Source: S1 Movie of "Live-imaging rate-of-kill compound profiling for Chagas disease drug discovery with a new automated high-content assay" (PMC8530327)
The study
The authors build a live-imaging assay that follows the same host cells infected with Trypanosoma cruzi, the parasite that causes Chagas disease, over several days, to measure how fast test compounds act on the parasites inside the cells.

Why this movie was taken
It is the vehicle control (DMSO, no drug). H9C2 cardiomyocyte host cells express nucleus-restricted eGFP (green: host nuclei; cytoplasmic eGFP is low). Parasites of the Silvio X10/7 A1 strain express the far-red protein E2-Crimson (shown red). Host cells were exposed to trypomastigotes for 24 h, washed, incubated for 6 h, then replated near confluence in 384-well plates and imaged in an IncuCyte Zoom with a 20x objective. Single panel, fluorescence only, 0.40 x 0.34 mm; scale bar 100 µm. The printed clock runs from day 0, 0:00 to day 4, 10:00 (106 h). The methods state imaging every 3 h, but the frame count suggests about 2 h per frame; the exact interval is unsure.

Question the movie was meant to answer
Without drug, what happens to the parasites and to their host cells over the days after plating, and when?

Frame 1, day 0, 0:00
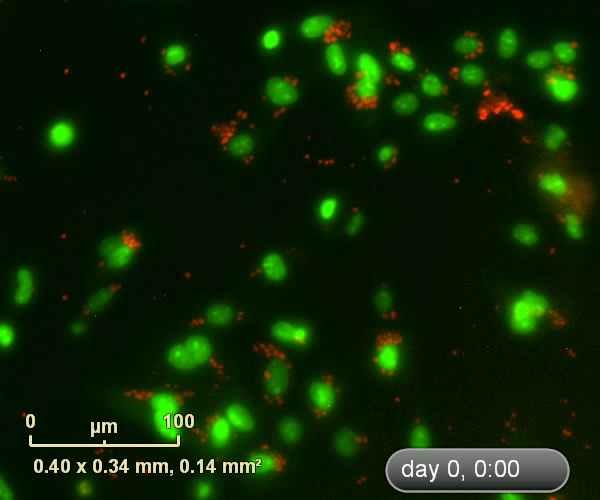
Trypanosoma cruzi lives here as a parasite of the cytosol in H9C2 cardiomyocytes. From other work, motile trypomastigotes invade, escape their vacuole and round up into amastigotes, which divide by binary fission after a lag of about a day. After several days they turn back into trypomastigotes, and the host cell ruptures and releases them. Nuclear eGFP reports the host cells and E2-Crimson the parasites. Without drug, the movie should reveal how fast the parasites multiply, when they exit and what this costs the host.

The infection is already established but uneven, as expected at least 30 h after exposure began. Many host nuclei have a few to about twenty separate, roundish parasites beside them, often gathered at one side or in a partial ring, which fits amastigotes in the unlabelled perinuclear cytoplasm. Other nuclei have none nearby. The larger groups could reflect several invasions, early division or both; one frame cannot separate these. Isolated parasites far from any nucleus are probably leftover extracellular ones, though some may sit in spread or dimly labelled cells. A bright cluster without a nucleus may mark a non-expressing or dying host. Nuclear eGFP varies widely; small, intense nuclei could be strong expressors, rounded cells or dying ones.

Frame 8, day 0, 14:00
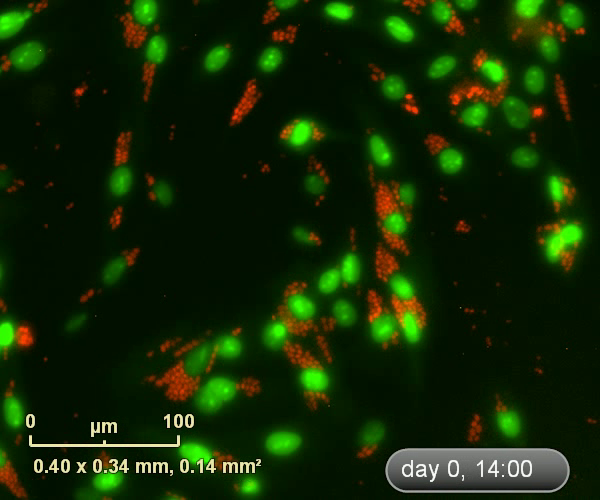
The amastigotes are now multiplying inside their hosts. Around one dim nucleus in the lower field, a loose crescent of about twenty parasites fills out steadily into a packed group of roughly fifty by 12:00. That is about one doubling or slightly more, with no obvious pause, though overlap makes counts approximate. Binary fission in the cytosol explains this better than new invasion, because the group enlarges as one compact mass. Many lone parasites away from nuclei stay single, as expected of leftover extracellular ones; small groups there may lie in non-expressing hosts.

Meanwhile the cardiomyocytes spread, migrate and align after replating. Their parasites travel with them and become arranged in tapered files at one or both ends of the nucleus, probably because the narrowing cytoplasm confines them. Heavily infected cells keep smooth, eGFP-retaining nuclei and move about, so the burden is still tolerated; I see no clear rupture or release. Close nuclear pairs near 12:00 could be host division, but cells crowding together would look similar.

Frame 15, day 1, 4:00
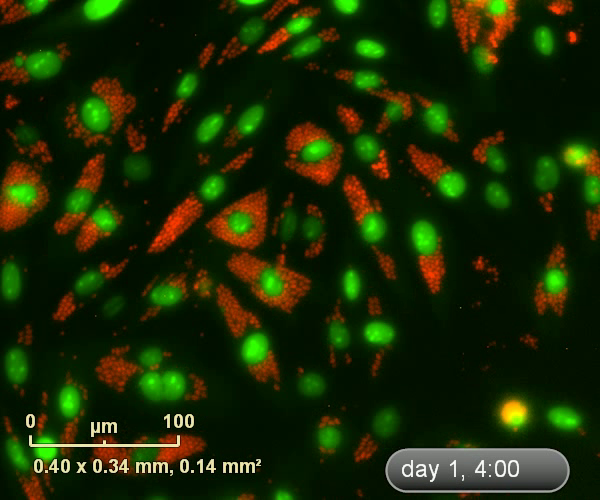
The amastigotes keep dividing and now fill much of the cytosol in the most heavily infected cardiomyocytes. One central host, followed throughout, goes from a partial ring of parasites around its nucleus to a packed sheet reaching its cell edges. The parasites thus outline the otherwise unlabelled cytoplasm, as in the triangular host beside it. The filling is gradual, which fits repeated fission. Other hosts still carry only small groups, probably from fewer founders or slower or later growth.

Hosts still move into the gaps, and infection does not seem to stop their division. Between 0:00 and 2:00 on day 1, one dim, parasite-ringed nucleus is replaced by two smaller ones with parasites on their outer sides, probably mitosis that shared out the infection.

Most loaded nuclei stay smooth and eGFP-positive. A rounded cell with overlapping eGFP and E2-Crimson, present from 2:00, may be dying or detaching, but mitotic rounding is possible. I see no clear burst or spreading cloud of released parasites.

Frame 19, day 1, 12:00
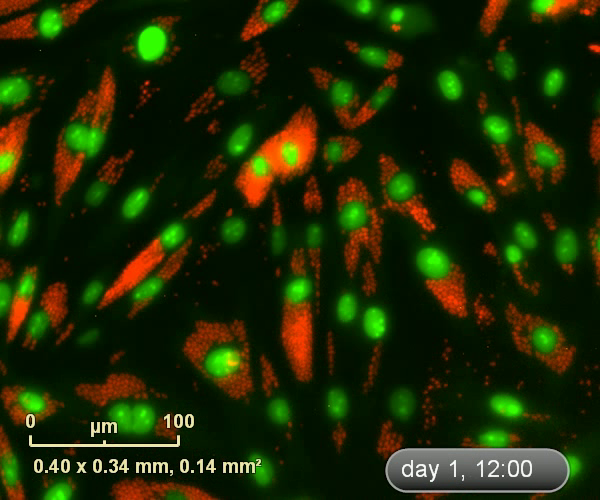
The infection is moving from spreading across the cytosol to packing it. In the most loaded hosts, E2-Crimson becomes brighter and less granular, so single amastigotes are hard to pick out. The central ring-infected host brightens from 6:00, and the triangular one stretches into a spindle by 10:00, then shortens against it. Continued fission probably stacks parasites in layers as these hosts narrow and thicken. Early change toward trypomastigotes could also blur them, but no elongated forms are resolvable.

These crowded hosts still move and keep their nuclear eGFP. The rounded double-positive cell noted earlier stays rounded until 8:00, too long for ordinary mitosis, then is lost, favouring death or detachment. More scattered parasites lie near its site by 12:00. They may be released amastigotes, or sit in a thin, non-expressing host. A small nucleus with eGFP in its cytoplasm could mean mitosis or nuclear leakage. Mass release has not begun.

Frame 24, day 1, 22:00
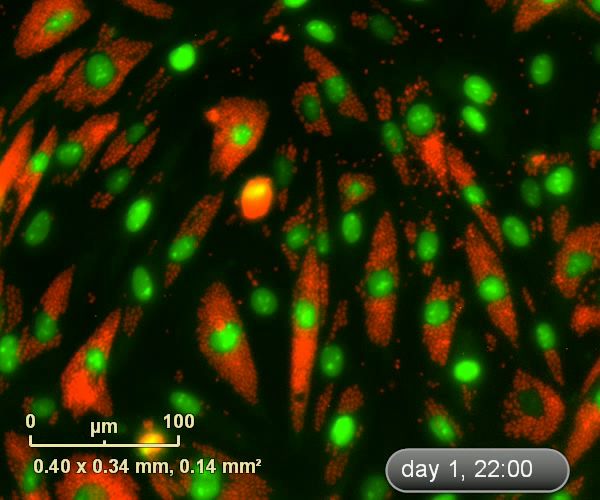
The amastigotes keep dividing, and hosts that held moderate numbers at 12:00 are now full: several spindle-shaped cardiomyocytes have cytosol packed on both sides of the nucleus. Growth therefore continues, but is staggered between cells.

One of the paired, densely packed central hosts rounds up by 14:00, with eGFP overlapping E2-Crimson, then shrinks into a compact body that stays rounded until 22:00. Eight hours is too long for ordinary mitosis, so it is probably dying or detaching, though its parasites remain contained. Its partner instead flattens and turns dimmer and granular again, so much of its earlier brightness came from cell thickness.

By contrast, a lightly infected host with a large, bright nucleus rounds at 14:00 and is replaced by two compact nuclei at 16:00, very probably mitosis. Scattered parasites nearby seem to shift as a loose group, favouring carriage in a thin, dim host over release. I see no mass egress, and no elongated trypomastigotes are resolvable.

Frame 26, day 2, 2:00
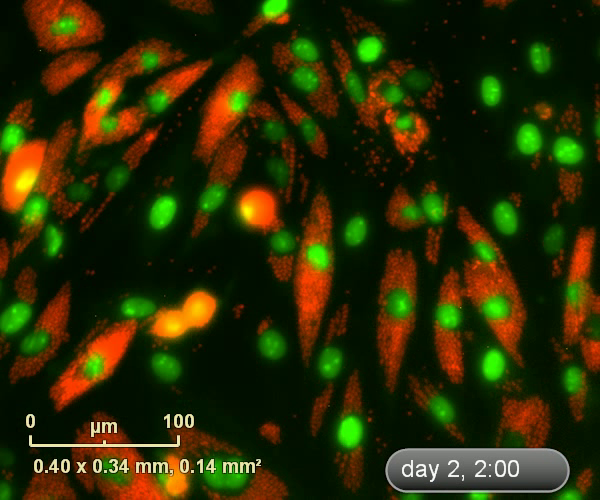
Even heavily infected cardiomyocytes still divide, so parasite load has not yet blocked the host cell cycle. Toward the upper left, a packed host rounds at day 2, 0:00 with eGFP spread through its cytoplasm, as expected when the nuclear envelope breaks down. By 2:00, two smaller nuclei occupy adjoining parasite-filled cells: probably daughters that shared the amastigotes. The full spindle-shaped host near the scale bar has also gone by 2:00, and two joined, rounded bodies with mixed eGFP and E2-Crimson lie about 25 µm away. This fits late division, though two dying cells in contact remain possible until they respread.

The host rounded since day 1, 14:00 contrasts with them: twelve hours on, it is a sphere dense with parasites, its eGFP pushed to one edge, still favouring death or detachment. Its signal remains contained. About 80 h after exposure began, other hosts remain packed, granular and eGFP-positive, with no clear mass egress.

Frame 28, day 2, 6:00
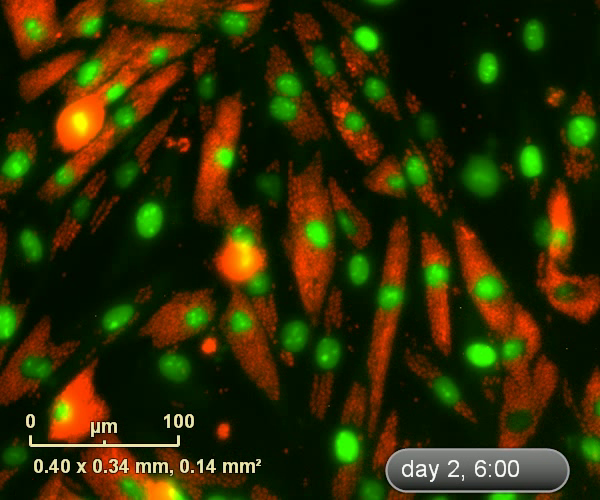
Heavily loaded cardiomyocytes can complete division and recover: the two joined, rounded bodies near the scale bar have respread by 4:00 as neighbouring cells, each with a smooth nucleus and densely packed amastigotes. This supports the mitosis reading over paired death and shows that both daughters inherited the infection. At 6:00, a host with few or no visible parasites has rounded and its eGFP is diffuse, probably entering mitosis as its nuclear envelope breaks down.

Other full hosts are contracting. One bright, packed cell at the left goes from elongated to nearly round by 6:00, with eGFP still concentrated centrally. This could be pre-mitotic rounding or early detachment. The long-rounded sphere is still intact after 16 h but has shifted about 40 µm since 4:00, probably because it is loosely attached, and its edge looks rougher, perhaps from blebbing. No mass egress is visible, so amastigote growth remains largely contained.

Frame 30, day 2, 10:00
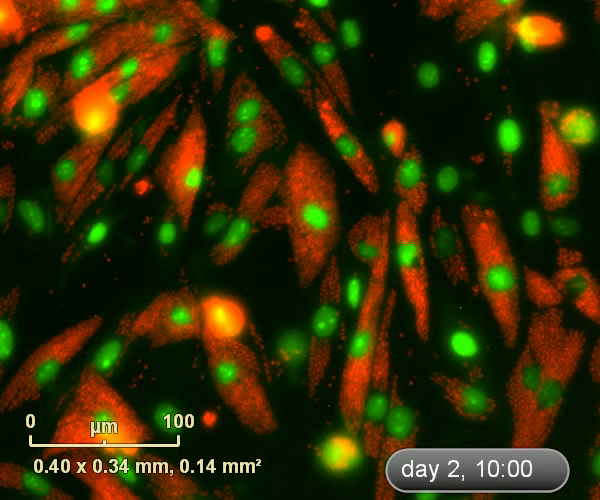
Host division is now a conspicuous part of the response, alongside continued amastigote growth. The sparsely infected host that rounded at 6:00 is replaced by two small nuclei by 8:00, which move apart, confirming the mitosis reading. At the left, another host's single large nucleus gives way to two compact ones between 8:00 and 10:00. By 10:00 three more hosts have rounded with eGFP spread through the cell, two with E2-Crimson mixed in; they are probably entering mitosis, although death is not excluded until daughters appear.

Other hosts are failing. A small triangular infected cell shrinks stepwise into a compact body where eGFP and E2-Crimson overlap, probably dying. The packed cell at the left stays rounded, so detachment now looks likelier than mitosis. The long-rounded sphere, at 20 h, has drifted further but is smooth-edged again, so its roughness did not lead to rupture. By contrast, the bright host beside the scale bar spreads and dims, so contraction can be reversible. Mass egress is still absent.

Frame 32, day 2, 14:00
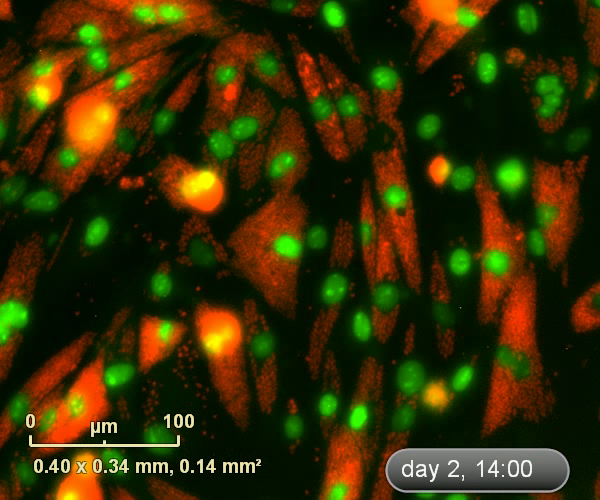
Cardiomyocyte division continues alongside amastigote growth. The parasite-poor host that was bright at 10:00 gives way to two compact nuclei by 12:00, which then separate. Two nuclei also replace the rounded, double-positive host near the lower edge, supporting mitosis. The other rounded, double-positive host, at the upper right, divides less normally: by 12:00 a row of nuclear lobes lies at its place, and by 14:00 a respread, parasite-ringed cell there carries a cluster of about five. This fits faulty chromosome segregation or failed cytokinesis. In infected fibroblasts T. cruzi does block cytokinesis and leaves several nuclei per cell [PMC2709661], but one lightly infected host here had two large, touching nuclei from day 0, so infection need not be the cause.

Packed hosts keep changing shape. One spindle rounds within 2 h, and its eGFP then forms two bright lobes, so division or nuclear fragmentation is possible. The large central host instead flattens into a dimmer, granular sheet, again showing that brightness depends partly on cell thickness. The long-rounded sphere is still intact at 24 h.

Near the scale bar, a compact E2-Crimson body loosens by 12:00, and scattered parasites are more evident nearby by 14:00. This suggests small-scale release from a host remnant, though a thin, dim host could also hold them. Mass egress and resolvable trypomastigotes remain absent.

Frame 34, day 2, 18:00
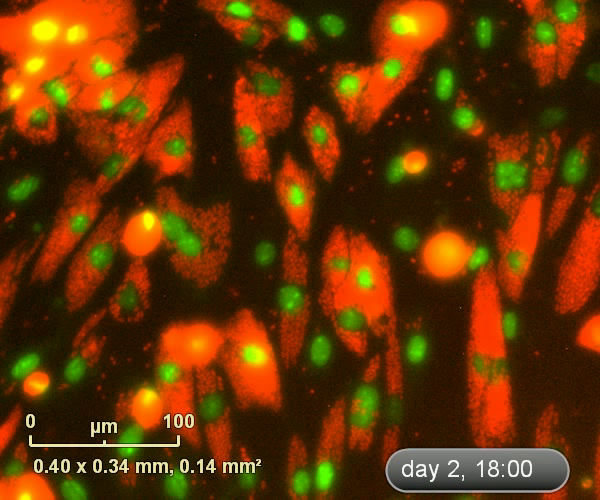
The infected cardiomyocytes pull in abruptly between 16:00 and 18:00. Overlapping spread hosts at the upper left become a dense pile with smoother edges, other packed hosts shorten, and gaps open. The trigger was probably a disturbance of the whole plate, such as handling or a change of medium or temperature, rather than the parasite burden of this well: E2-Crimson background jumps at the same clock time in the study's nifurtimox and benznidazole wells, which hold almost no parasites, and the benznidazole field also shifts sideways by roughly 35 µm. Part of the shared movement here may therefore be the plate. The doubled overall E2-Crimson signal is not a burst of amastigote growth; raised background and thicker cells explain much of it, so brightness cannot be compared across this step. Whether heavily loaded hosts contract more readily than clean ones cannot be judged, because clean cytoplasm is nearly invisible.

The spindle that rounded by 14:00 remains a sphere with one compact eGFP mass at its edge, so dying or detaching now seems likelier than division. A new large sphere near the right-hand spindles, with diffuse eGFP, could be mitotic or detaching. Division continues: the rounded, parasite-poor host at the right is probably replaced by two small nuclei by 16:00. The multilobed nucleus persists to 18:00, favouring a lasting abnormality. About 96 h after exposure began, parasites remain largely contained, without clear mass egress.

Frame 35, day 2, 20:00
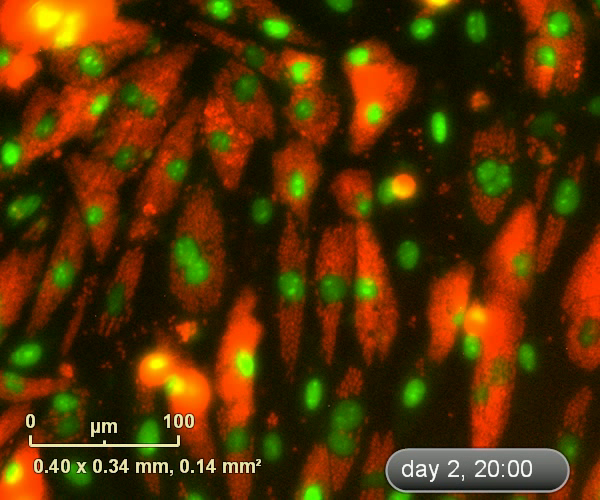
Most infected cardiomyocytes recover from the abrupt contraction at 18:00. Much of the upper-left pile loosens into separate, spread hosts, and the bright central group resolves into slender, dimmer cells with granular, packed amastigotes. Such quick recovery argues against a shared, lasting loss of adhesion and fits a temporary disturbance or change in tension. The parasites are unlikely to have fallen in number; thinner cells and a lower overall signal probably explain the dimming.

Recovery is not universal. One bright mass at the upper-left edge stays contracted, with irregular eGFP. The sphere with eGFP at its edge is no longer where it stood, so it has probably detached or drifted. Where the larger sphere lay near the right-hand spindles, a spread, packed host with a small nucleus now adjoins a smaller rounded body. They may be its daughters, one still respreading, but this is unproven.

The lobed nucleus persists beside its parasites, supporting a lasting division defect. Small E2-Crimson clumps lie between hosts, without clear mass egress.

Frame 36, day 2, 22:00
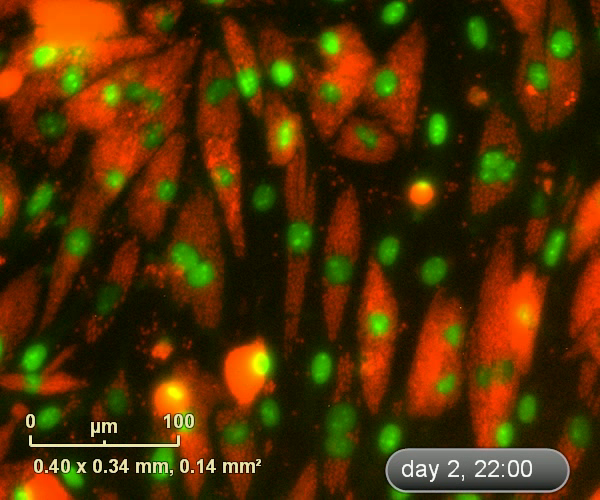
The infected cardiomyocytes keep respreading, and the fate of the large sphere by the right-hand spindles is clearer. The smaller rounded body left there at 20:00 is gone, and two similar small nuclei now lie in one broad, spread, amastigote-packed area. This strengthens the mitosis reading. I cannot see a boundary between them, so they could be adjoining daughters or one binucleate cell. The bright group at the upper centre also loosens into separate, dimmer hosts, so its earlier brightness came partly from thickness.

Contraction still strikes single cells. The long, packed host above the scale bar shortens within 2 h into a dense body with its nucleus at one edge, which could be early detachment, pre-mitotic rounding or a reversible pull-in. The upper-left mass stays contracted.

The multilobed nucleus, now about 8 h old, remains in a spread, granular host, so faulty division need not kill quickly. Small parasite clumps persist between hosts, but about 100 h after exposure began there is still no mass egress.

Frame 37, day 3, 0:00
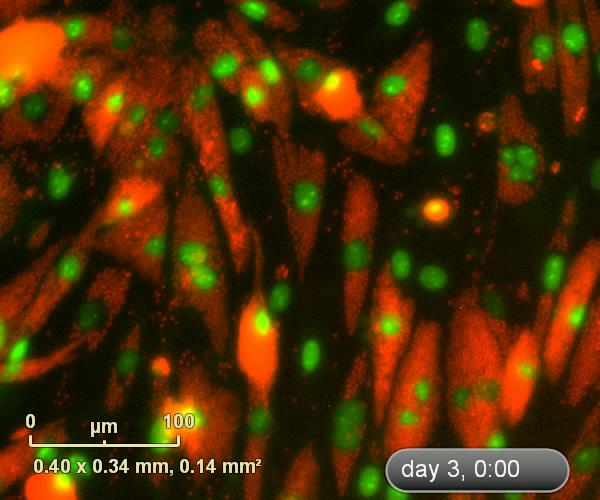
Contraction of packed cardiomyocytes proves reversible again, so it does not by itself mean that the host is dying. The dense host above the scale bar, pulled in at 22:00, is a spindle by 0:00 with a thin process at each end and one smooth nucleus. That argues against pre-mitotic rounding and irreversible detachment. In the upper centre, one packed host does the opposite, drawing into a dense body with its nucleus at one edge; its fate is open. The upper-left mass is still contracted but has shifted roughly 35 µm, so it may be loosely attached.

Near the right-hand spindles, the two similar nuclei move together and lie closer within one tapered, parasite-filled outline, which favours a binucleate cell over two daughters. The multilobed nucleus still persists, its lobes now more distinct, in a granular host.

Small parasite clumps remain between hosts. At about 102 h after exposure began, the amastigotes remain largely contained, without mass egress or resolvable trypomastigotes.

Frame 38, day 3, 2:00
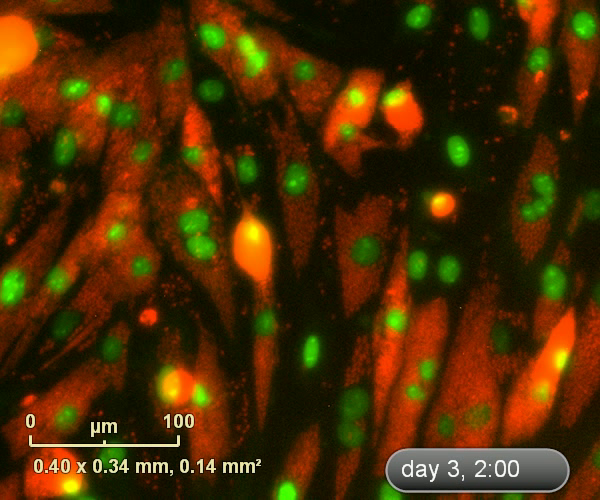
Most packed cardiomyocytes keep cycling between contraction and spreading without rupturing. The host above the scale bar has shortened again into a dense, tapered body and moved about 60 µm along the line of its upper process. Its trailing neighbour, still granular and stretched, has moved a similar distance, so the two may be linked or pulled along the same track. eGFP now tints much of the dense body while remaining brightest at one end; this could be nuclear leakage, early mitosis or simply overlap in a thick cell. In the upper centre, one compact host apparently loosens while its triangular neighbour contracts, though their crowding makes the pairing uncertain.

The bright pile beside the scale bar resolves into a rounded, double-positive body next to a spread host. That body may be dying or detaching, or dividing. Nearby, a loose patch of separate, roundish parasites is clearer than before. It could be local release or a thin, dim host.

The multilobed nucleus persists at about 12 h. There is still no mass egress, and no elongated trypomastigotes are resolvable.

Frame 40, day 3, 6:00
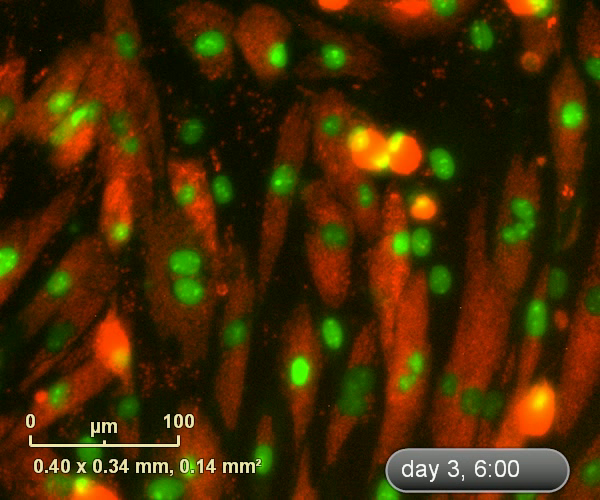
Contraction now ends in cell loss for some packed cardiomyocytes, while others still recover. The dense host above the scale bar rounds into a sphere by 4:00, its eGFP gathered to one side, and is gone by 6:00. No matching daughters or dense parasite cloud appear there, so detachment is likelier than mitosis or local rupture, although released parasites could disperse between frames. The contracted upper-left mass is also missing by 4:00, either detached or carried out of view.

In the upper centre, two loaded hosts become touching, rounded bodies and stay so at 6:00; their fate is open. The right-hand spindle shortens stepwise into a compact body, whereas a contracted host near the top respreads.

The two close nuclei beside the right-hand spindles still share one outline, and the multilobed nucleus persists at about 16 h. Scattered parasites are more exposed between hosts, perhaps from small releases or uncovered by host movement. About 108 h after exposure began, most remain contained, with no resolvable trypomastigotes.

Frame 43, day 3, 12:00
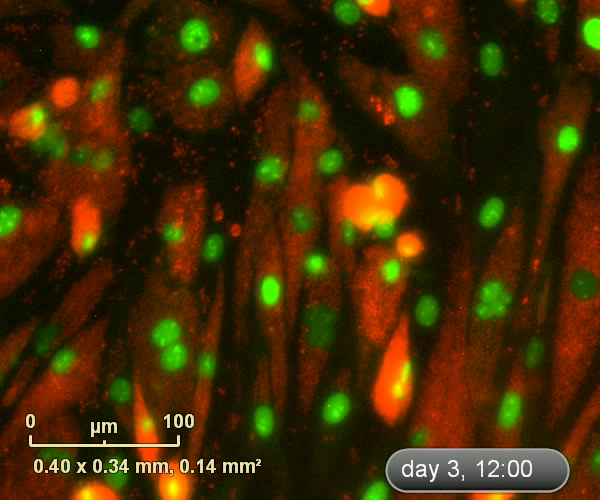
Contraction continues in packed cardiomyocytes one at a time, with different outcomes. The two touching, rounded hosts in the upper centre remain joined at 12:00, eight hours after rounding; this is too long for ordinary mitosis, so they are probably dying or detaching, with their parasites still contained. The compact host at the lower right becomes a sphere beside a second one by 10:00, and both have left their place by 12:00 with no parasite cloud, so drift or detachment is likelier than local rupture. By contrast, the contracted host above the scale bar lengthens into a thin spindle.

A host with a lobed nucleus narrows and brightens stepwise until it is a dense teardrop at 12:00, again mostly thickening rather than sudden growth. The multilobed nucleus persists at about 22 h, and two large, touching nuclei stay together in one broad host, suggesting binucleation. From 8:00, a clump of distinct parasites travels beside a bright upper nucleus, so it is probably inside or attached to that host. About 114 h after exposure began, mass egress and resolvable trypomastigotes are absent.

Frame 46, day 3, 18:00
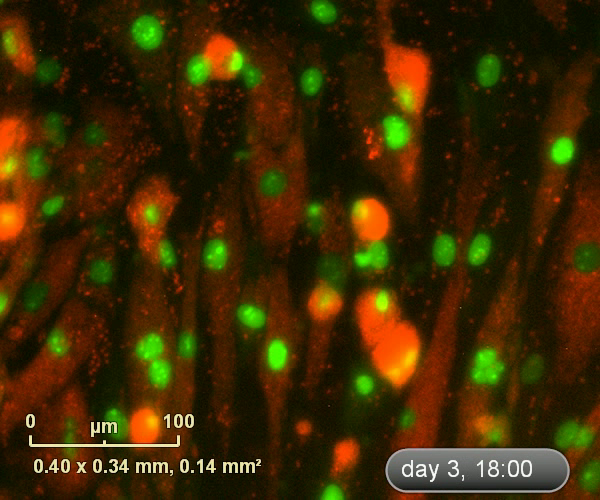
Loss of packed cardiomyocytes continues one cell at a time. One of the two joined, rounded hosts in the upper centre is gone by 14:00, with no daughters or dense parasite cloud beside its partner, so detachment is likelier than local rupture. The partner stays spherical 14 h after rounding, with eGFP at its edge, probably dying.

More hosts contract: a spindle near the top shortens stepwise into a compact body by 18:00, and the teardrop host broadens while its granular neighbour pulls in against it. At the upper right, a dense body with a thin trailing process probably derives from a broad host there. Beside the teardrop, one nucleus becomes diffuse eGFP at 16:00, then a compact nucleus lies nearby; this fits mitosis, but its sister is unclear.

At the upper left, dozens of separate parasites form a loose group by 14:00, part of it tightly clustered at 16:00, and the group is looser by 18:00. This could be a small local release or a dim, thin host coming apart. Elsewhere the density of separate parasites between hosts does not rise, so any releases are still small or are cleared as fast as they occur. The multilobed nucleus persists at about 28 h. About 120 h after exposure began, neither mass egress nor resolvable trypomastigotes are evident.

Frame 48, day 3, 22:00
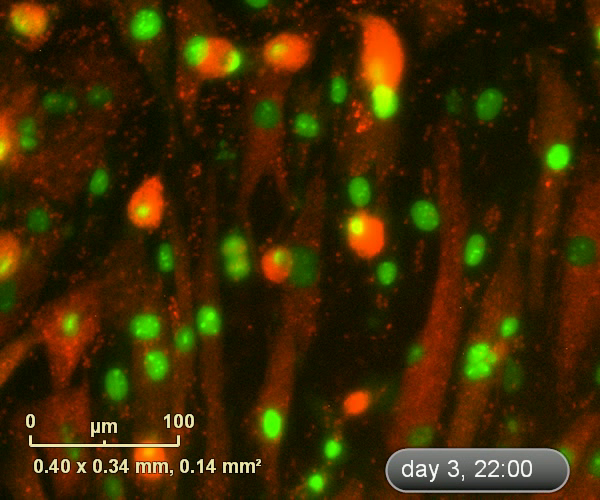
Packed cardiomyocytes are now being lost faster: three dense, parasite-filled bodies in the centre become two by 20:00 and one by 22:00. They move too much to say whether the survivor is the long-rounded sphere or the teardrop's neighbour. The teardrop, itself a sphere by 20:00, is most likely the later loss. Only a few parasites lie in the vacated area, favouring detachment over local rupture, though released parasites could disperse between frames.

More hosts are contracting. A broad, granular host near the top becomes a compact body by 20:00, and another at the left shrinks stepwise into a dense one.

Division goes on beside this loss: a bright, parasite-poor host at the lower edge enlarges at 20:00 and gives two compact nuclei by 22:00, very probably mitosis. A single nucleus left of centre is likewise replaced by two joined, double-positive bodies, perhaps late division. The multilobed nucleus persists at about 32 h. Scattered parasites remain widespread, but at about 124 h after exposure began I see neither mass egress nor resolvable trypomastigotes.

